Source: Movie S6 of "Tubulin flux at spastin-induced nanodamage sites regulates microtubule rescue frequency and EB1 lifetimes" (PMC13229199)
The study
The authors use purified proteins and TIRF microscopy to examine what happens to microtubules when spastin, which pulls tubulin subunits out of the microtubule wall, acts with soluble tubulin present.

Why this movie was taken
It is one of a pair comparing soluble GDP-tubulin with GTP-tubulin; this one has GTP-tubulin. GDP-microtubule extensions were grown from GMPCPP seeds and capped with GMPCPP-tubulin to suppress end dynamics. 12 µM GTP-tubulin with EB1-GFP was perfused first, then 5 nM spastin with GTP-tubulin and EB1-GFP. EB1 is an end-binding protein; EB1-GFP shows where it sits. Three panels show the same field: left, GDP microtubule extensions (grey); middle, EB1-GFP (grey); right, merge (microtubules magenta, EB1-GFP cyan). Yellow arrows are added by the authors. Scale bar 10 µm. A clock in seconds is printed on later frames (31.0 s at the end); the opening frame has none, and is probably, but not certainly, before spastin. Frame interval not stated.

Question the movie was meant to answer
Where is EB1-GFP on the microtubules, and does its distribution or the microtubules themselves change over time when spastin and GTP-tubulin are present?

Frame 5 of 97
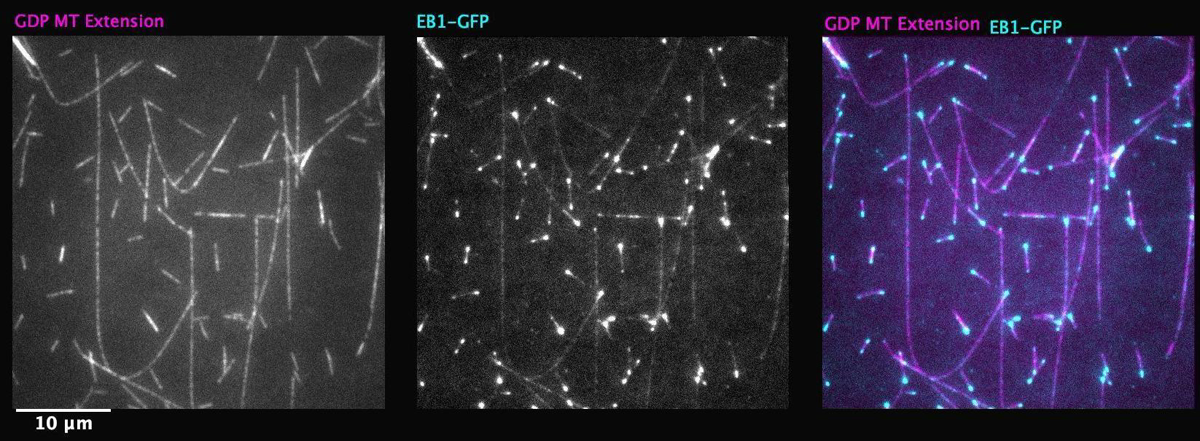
Microtubules are hollow tubes of αβ-tubulin that normally grow by adding GTP-tubulin at their ends; the GTP is hydrolysed soon after incorporation, leaving a GDP lattice behind a short nucleotide cap. Here, GDP extensions grown from stable GMPCPP seeds carry GMPCPP caps that suppress end dynamics, so the shaft itself can be tested. EB1 binds between protofilaments and, in other work, prefers the GTP-like or GDP-Pi lattice near growing ends over the mature GDP lattice. Spastin, an ATP-driven hexamer, grips tubulin tails and pulls subunits from the wall. The resulting damage could widen into a cut, or soluble GTP-tubulin could refill it, creating new EB1 sites within the shaft.

The array now looks largely intact: long shafts run for tens of micrometres without obvious cuts, among many short microtubules. EB1 is concentrated at the ends, often more strongly at one, while most shafts carry only faint signal, as expected for a GDP lattice. The brighter end is probably the plus end, but a single frame cannot separate new GTP-tubulin growth from EB1 binding to the GMPCPP cap. Some brighter spots along shafts coincide with crossings or neighbouring ends, so they are not evidence of repair. The movie's opening card labels this stage as before spastin perfusion, so it is the baseline with GTP-tubulin and EB1 alone.

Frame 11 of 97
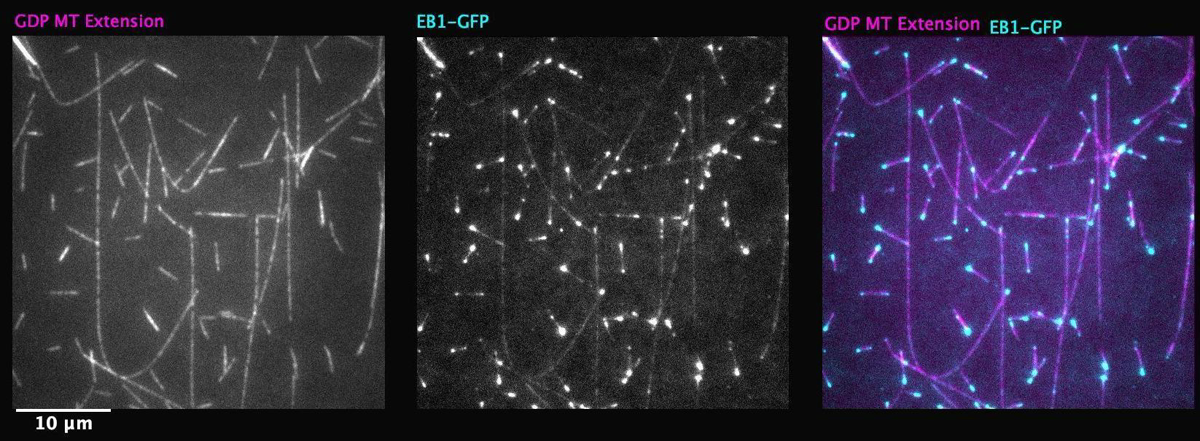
The microtubule array is still at its baseline: EB1-GFP exchanges on and off the lattice while the polymer stays in place. The long shafts keep their length and continuity, with no new gap or lasting bend that would indicate severing.

EB1 stays concentrated at the ends, and the brightest spots on the long microtubules do not visibly advance over these few images. Stationary GMPCPP caps alone are a poor explanation. In the partner movie with GDP-tubulin, similarly capped microtubules carry EB1 evenly along their length without bright ends, and in other work EB1 coated GMPCPP lattice uniformly and marked ends only while they grew in GTP-tubulin (PMC2761489). The end signal here therefore probably reports GTP-tubulin adding beyond the caps, too slowly to see as movement over so short a stretch. Along the shafts, EB1 signal brightens and fades from frame to frame without building into persistent patches, consistent with brief, weak binding to the GDP lattice and not with repaired sites.

Several short microtubules pivot, and one settles onto the surface and comes to lie against a long shaft. They are probably loosely tethered and moving thermally, so the EB1 they bring near a shaft should not be read as recruitment to damage.

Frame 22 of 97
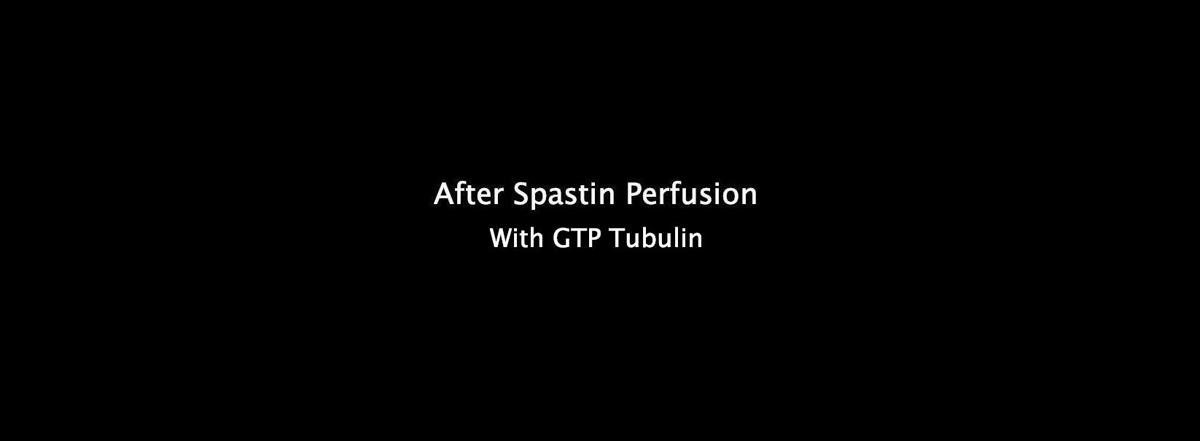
Spastin now joins the GTP-tubulin and EB1-GFP around the microtubules: a title card announces the post-perfusion part of the movie, and no microtubules are visible. EB1 at the ends and its faint, flickering signal along the shafts in the earlier frames are therefore the reference for what follows. The card does not say how long spastin has been acting when imaging resumes.

From here, two processes probably compete at each place where spastin removes subunits: further loss, which would thin or break the shaft, and refilling with GTP-tubulin, which could create a GTP-like patch that EB1 prefers. Refilling would be supported by EB1 signal that appears within a previously dim shaft, away from ends and crossings, and persists. Because new subunits might also add at freshly cut ends, the tubulin signal must be checked for continuity there.

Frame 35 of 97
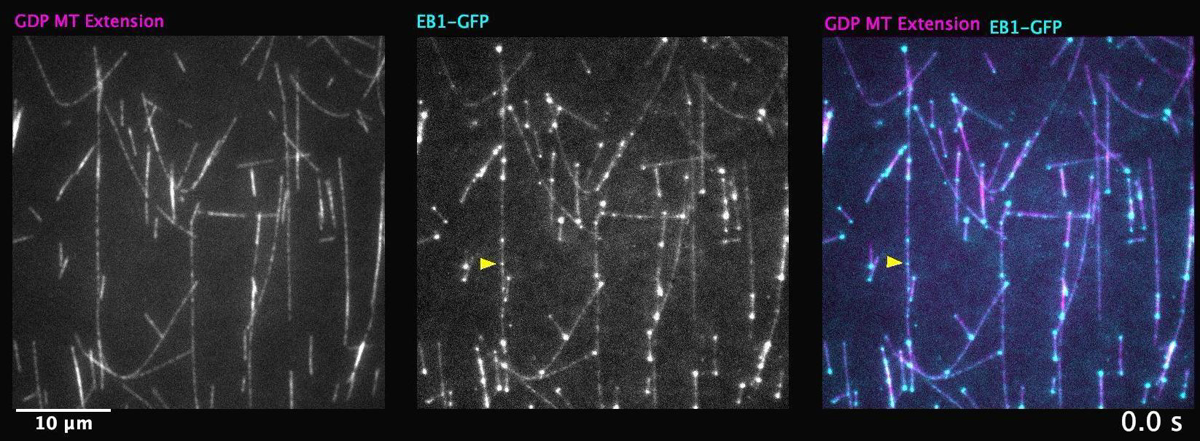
With spastin and GTP-tubulin now present, the long microtubules remain standing: at 0.0 s their shafts run on without an obvious cut, so any subunit removal has not yet broken them. The clock probably starts when this sequence starts and need not mark spastin's arrival.

EB1 is still strongest at ends, but it also forms discrete spots along some long shafts over the faint lattice signal. The arrowed shaft carries a small spot where the tubulin signal is continuous, which argues against a freshly cut end. It could be an early patch of GTP-tubulin refilling a spastin-made gap, or a brief cluster of EB1 on the GDP lattice like those in the baseline; only persistence or brightening can separate these. Other spots flank brighter tubulin segments or sit at crossings and neighbouring ends, so they probably mark short microtubules or seed and cap boundaries and are weaker evidence of repair.

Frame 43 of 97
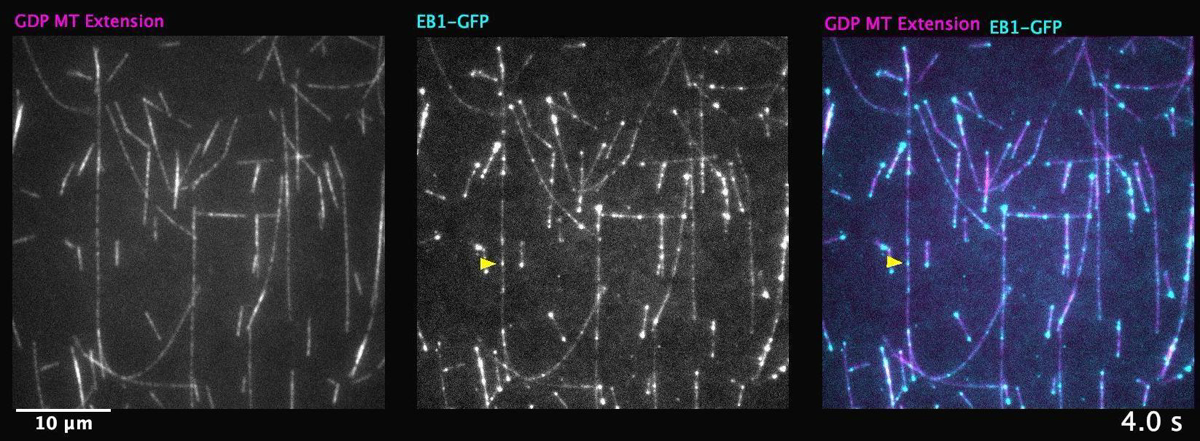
The EB1 spot at the arrow now behaves like a site fixed in the wall of the long microtubule. EB1 stays at the same point through most of these 4 s, brightening soon after the start and weakening by the end, so molecules probably exchange there. A short tethered microtubule pivots past with EB1 on its tip and could have added signal, but once it swings clear a dim spot remains on the shaft. That favours a lattice site, probably a small patch of GTP-tubulin filling a gap made by spastin. The baseline showed no lasting spot there, which makes a pre-existing defect less likely without excluding it. The tubulin shaft stays continuous through the site.

Elsewhere, spastin already seems to cut. A curved microtubule loses its hooked end between 2.5 and 3.0 s. The looped microtubule that crosses the first shaft is whole at 3.0 s, deforms at 3.5 s and has parted near that crossing by 4.0 s, its longer arm springing into a straighter path. Bent walls may fail first because stored strain pulls weakened lattice apart. An EB1 spot on the loop's other shoulder has kept its place since 0.0 s. A strong EB1 spot over another curved microtubule leaves with the end of a short one, confirming that spots at crossings can mislead.

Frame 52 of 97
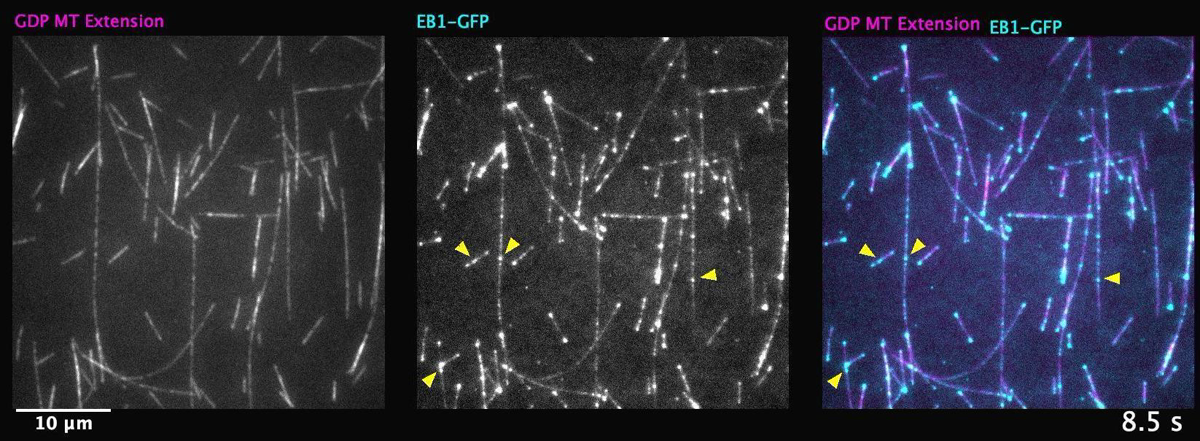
Spastin and GTP-tubulin now act with opposite results in different microtubules. Refilling is suggested where EB1 gathers inside walls that hold. The clearest site is on a long shaft across the field, where an EB1 spot stays at one position from 4.5 to 8.5 s, varying in brightness, with no visible break in the tubulin. At the first arrowed shaft, the old spot fades to a weak signal by 6.5 s, and the spot that appears at 8.0 s is a different site: measured against the lattice's own bright and dark speckles, it lies about 0.5 µm away. EB1 also marks the interior of a short pivoting microtubule from 6.5 s; the lower marked site, where short microtubules overlap, is weaker evidence.

Removal wins elsewhere. The broken loop kinks at its EB1-marked shoulder from 4.5 s and parts there by 6.0 to 6.5 s, leaving EB1 at the new end. The right-hand long shaft bends near one end from about 4.5 s, carries EB1 at the bend by 6.0 s and separates by 7.0 to 7.5 s. An EB1-marked site can thus be a patch that lasts or a place about to fail. If EB1 marks GTP-tubulin there, refilling was too little to keep these bent walls intact.

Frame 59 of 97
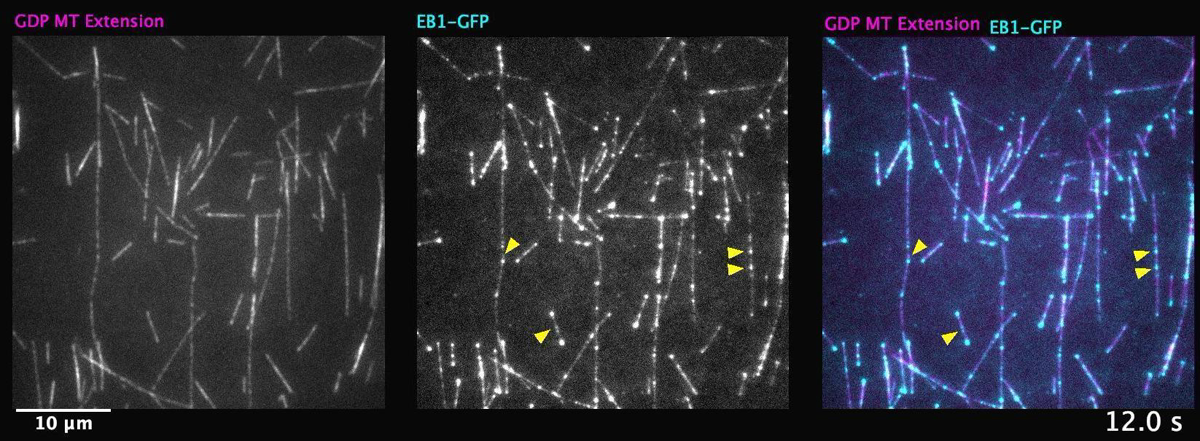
Spastin appears to sever another bent microtubule, so removal keeps outrunning refilling in places even with GTP-tubulin present. At 9.0 s the curved shaft is still continuous and carries an arrowed EB1 spot on its bend. By 9.5 s the arc is gone: one piece is nearly straight with a bent tip, and the other has probably collapsed onto the neighbouring microtubule. The likely sequence is that spastin weakened the wall, and the stored bending strain then snapped it open. EB1 at or near that point suggests a damaged, partly refilled site that failed, though one spot cannot prove this. The piece already cut from the right-hand shaft divides again by 10.0 s, and a nearby shaft folds sharply near its end at 11.0 s.

Other walls hold. EB1 remains at the first shaft's second site through 12.0 s with the tubulin still continuous, favouring a maintained patch, although the shaft begins to bow below it. The site called clearest earlier fades by about 9.5 s without a break, as EB1 loss or GTP hydrolysis in the patch could explain. The remaining part of the right-hand shaft gains one arrowed EB1 spot by 11.0 s and a second about 1.5 µm away at 12.0 s; the second is too new to judge.

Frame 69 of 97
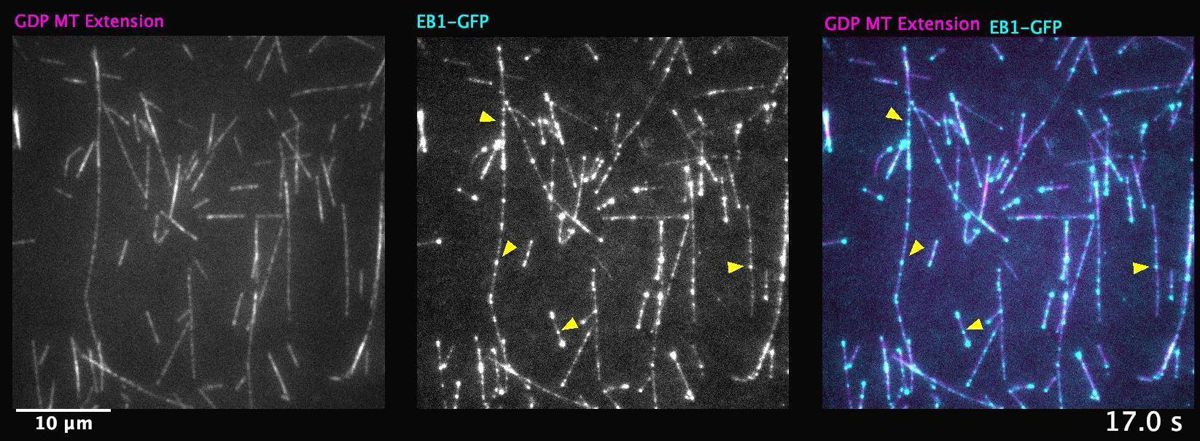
Spastin appears to break the central long microtubule, and this time the wall fails in visible steps. The shaft bows slightly at 12.0 s, kinks by 12.5 to 13.0 s and folds sharply by 14.0 s. By 15.5 s its upper part has separated, leaving a small loose fragment. A local kink before separation suggests the wall lost stiffness as subunits were removed, then gave way. An EB1 spot already sits close to the future break at 12.0 s and stays at the kink, so refilling, if that is what it marks, did not save this site. The new end then carries EB1 and does not visibly shrink by 17.0 s, too briefly to show whether GTP-tubulin stabilises it.

Two more cuts follow nearby. The straightened piece of the curved microtubule bends where it crosses the central shaft at 12.5 s and sheds its tip by 13.0 s. The central shaft also parts close to its far end by about 15.5 s, after an EB1 spot appears there at 14.5 s.

The first shaft bows further but stays continuous. EB1 persists at its marked site and at the bend below, and an arrowed site joins them higher up from 15.0 s. On the right-hand shaft, the second EB1 spot, previously too new to judge, persists to 17.0 s, favouring a maintained patch.

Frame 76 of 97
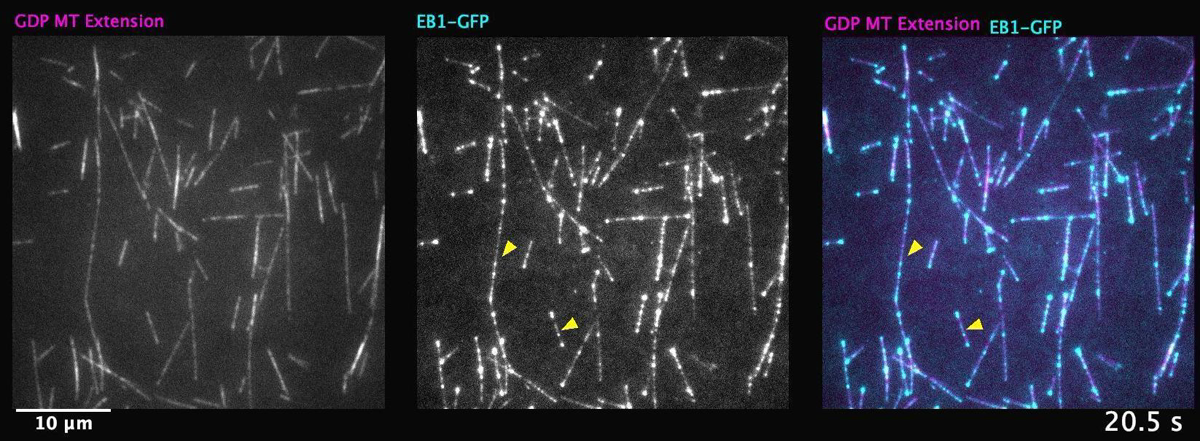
Spastin's two opposing outcomes continue, although few new cuts appear in this interval. The remnant of the central microtubule kinks near its free end from about 19.5 s, suggesting a soft spot. That EB1-marked end swings but does not clearly retreat over 3.5 s. An exposed GDP end can shorten by about a micrometre in that time, so added GTP-tubulin may be stabilising it, but brief pausing is possible. The hooked shape beside it is not a breaking piece: a short loose microtubule that was already separate several seconds ago swings its end against a neighbour and then away.

The first long shaft remains continuous at its middle marked site, where EB1 fluctuates, as expected if molecules exchange on a maintained patch. Higher up, its tubulin steps sideways from about 19.5 s, with EB1 on two facing tips. It has probably parted there, but a short bright microtubule lying along the shaft makes this uncertain. The marked short microtubule near the central remnant lies clear of neighbours and holds EB1 between its ends, which is stronger evidence for a site in its wall than spots at overlaps. The long diagonal carries almost no labelled tubulin in its middle stretch, as before spastin, while faint EB1 runs through it, so this stretch is probably poorly labelled lattice and not a cut.

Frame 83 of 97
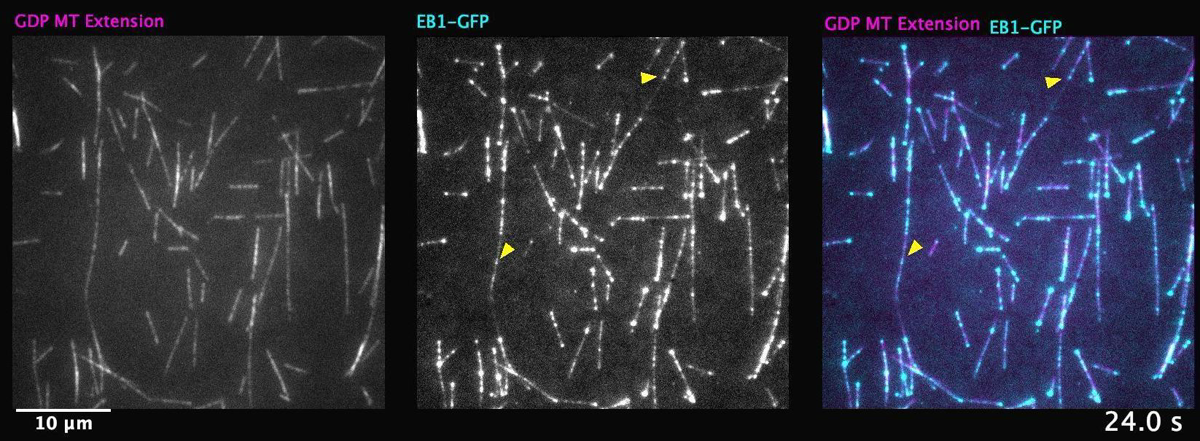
Spastin keeps winning at weakened walls, and three microtubules appear to break almost together. The central remnant folds at 21.5 s, about 3 to 4 µm from its free end and so not at the soft spot that kinked earlier. By 22.5 s it has become an upper piece, a lower piece and a fragment of about 2 µm, all carrying EB1. The long slanting microtubule beside the first shaft, EB1-spotted along its length, is continuous at 21.0 s and clearly in two by 22.0 s. The microtubule lying crosswise near the field's centre bends at 21.5 s and shows a gap at 22.0 s. Its halves later swing nearly back into line, which could be mistaken for rejoining, but the tubulin still looks interrupted at 24.0 s. Their tethers probably hold them in place. The new pieces do not visibly melt away within 2 s, again compatible with GTP-tubulin stabilising ends, though not proof.

The first long shaft stays continuous at its marked EB1 site. Below its bend, tubulin and EB1 dim together by 23.5 s, more consistent with lifting from the TIRF field than with selective EB1 loss. A newly marked EB1 site on the other long diagonal, from 23.5 s, sits where well-labelled lattice meets the poorly labelled stretch, so a lattice boundary could explain it as well as repair.

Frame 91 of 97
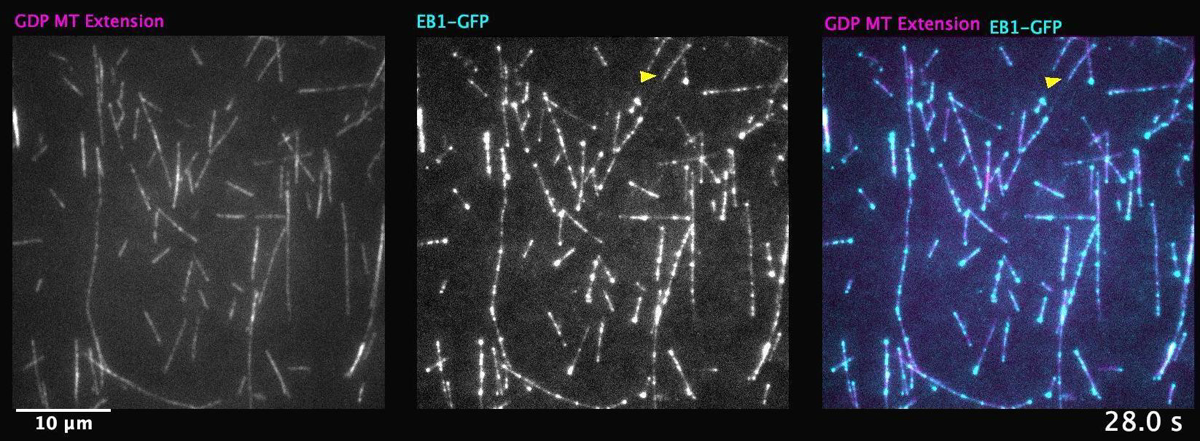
Spastin's damage and GTP-tubulin's likely refilling still coexist, and the pieces from earlier breaks now behave independently. The upper piece of the central remnant and its small neighbouring fragments pivot separately, closing to a V by 26.5 s and opening again by 28.0 s, as expected of unconnected, tethered polymers. The EB1-rich short microtubule lying crosswise above them also swings, but it was loose before the remnant broke, so it is not one of its pieces. In the broken microtubule near the field's centre, the left half tilts out of line from about 24.5 to 27.5 s and is back in line by 28.0 s, so the halves had not rejoined. The upper central piece stays near 4.2 µm from 24.5 to 26.5 s and the small fragment near 2 µm, again compatible with stabilised ends.

The diagonal shaft gives no good sign of failing. Its middle stretch has lacked labelled tubulin since before spastin, and faint EB1 still links the two labelled parts in several frames, including 26.0 and 27.0 s. The short, EB1-rich piece seen there from 25.5 s is a loose microtubule that tumbles in and out of focus. EB1 at the marked site fluctuates but stays detectable.

The first shaft's lower part regains both tubulin and EB1, supporting lifting rather than loss.

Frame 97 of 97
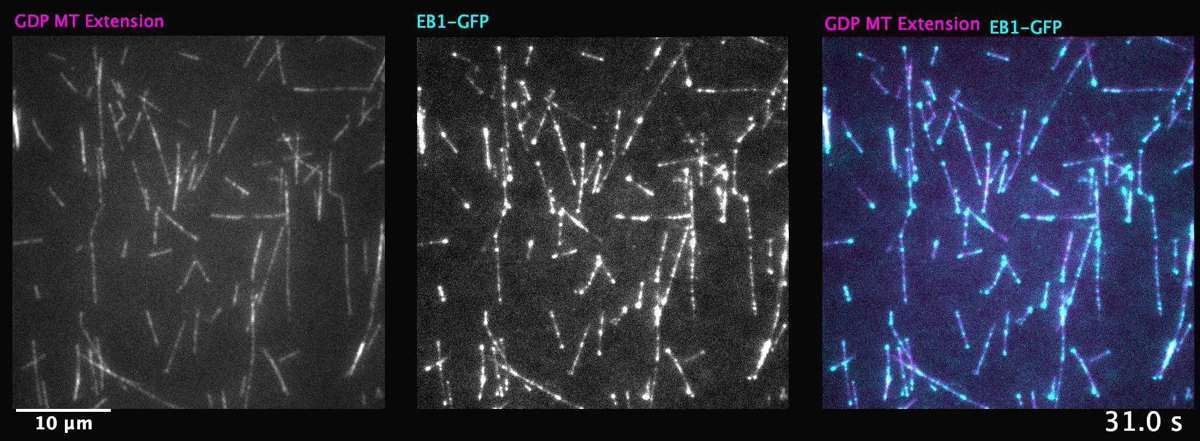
Spastin now appears to break the first long shaft at its lower bend, so EB1-marked patches there did not prevent failure. Its wall follows the bend without interruption at 29.5 s, shows two offset ends at 30.0 s and has clearly parted by 30.5 s. EB1 had marked this bend for about 20 s, so the site was probably damaged and partly refilled before bending strain snapped it. The upper piece straightens below, but its kink higher up, already present by 29.0 s with a bright EB1 spot, sharpens and may be another weakened site. Neither new end visibly shrinks by 31.0 s, too soon to judge stability.

The diagonal shaft's labelled lower part is straight again at 31.0 s, after a loose EB1-rich microtubule that had docked at its tip from 28.5 s moves away, and faint EB1 still runs along its poorly labelled middle.

The movie thus supports dispersed EB1-binding patches alongside progressive severing. EB1 alone cannot prove that each patch is newly added GTP-tubulin.

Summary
Spastin pulls tubulin out of the microtubule wall, and each gap can either widen into a break or be refilled by soluble GTP-tubulin. Before spastin, EB1 sits mainly at microtubule ends and only faintly on the GDP shafts (frames 5–11). With spastin present, discrete EB1 spots already lie within continuous shafts at 0.0 s and become more numerous. On the first shaft, EB1 relative to tubulin roughly doubles between the first 10 s and 20–28 s, and one site persists from 8.0 s to about 25 s, fluctuating, as expected if EB1 exchanges on a lasting patch.

Refilling, if that is what the spots mark, does not always prevent failure. Curved microtubules part first, by 3.0 and 4.0 s, then the right-hand shaft by 7.0–7.5 s, another curved one at 9.0–9.5 s and the central one at 12.5–15.5 s after kinking. Its remnant, a long slanting microtubule and a shorter one break at 21.5–22.5 s, and the first long shaft at its bend at 29.5–30.5 s. The new pieces show no obvious rapid shortening, so GTP-tubulin may also be stabilising their ends.

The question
EB1 occupies ends throughout and, with spastin and GTP-tubulin, also discrete sites along shafts. Frame 5 against 0.0, 12.0, 20.5 and 31.0 s shows this redistribution clearly. The microtubules change too: many of the long ones break, mostly at bends or kinks, yet most labelled polymer is still present at 31.0 s.

The GDP-tubulin partner movie supports a need for GTP-tubulin. There EB1 lies evenly along similarly capped microtubules with few bright spots or ends, and most polymer is gone by 31 s. In a companion movie with labelled GTP-tubulin and twice the spastin, tubulin enters shafts as discrete spots within seconds. The mechanism is still only partly shown here: incoming tubulin is not seen directly, the time since spastin arrived is unknown, and no GTP-tubulin-only control runs for equal time. Crossings, loose short microtubules and poorly labelled stretches also make some spots ambiguous.

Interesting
1. Breaks often occur at bends or kinks already marked by EB1; the loop that parted at 6.0–6.5 s had carried EB1 at its shoulder since 0.0 s. Damaged walls may soften, and bending strain may then complete the cut. Confidence is moderate, as EB1 spots are common and the sample is small. Comparing break rates on straight and deliberately bent microtubules, while mapping earlier EB1 spots, would test this.

2. Freshly broken pieces keep roughly their length for seconds, although exposed GDP ends usually shrink quickly. GTP-tubulin near the break may cap them. Spastin itself might slow shrinkage, but polymer disappears in the partner movie, where spastin acts with GDP-tubulin. Confidence is moderate, because pieces swing and observation is short. Laser-cutting microtubules with and without spastin, in GTP- or GDP-tubulin, and tracking both new ends would separate these.

3. On the first shaft, a second EB1 site appeared about 0.5 µm from one that had faded, and on the right-hand shaft two sites lay about 1.5 µm apart. Spastin may damage lattice again near an old patch, or sites may be independent. Confidence is low. Imaging differently labelled soluble tubulin together with EB1, with a slowly hydrolysed GTP analogue as comparison, would test this.

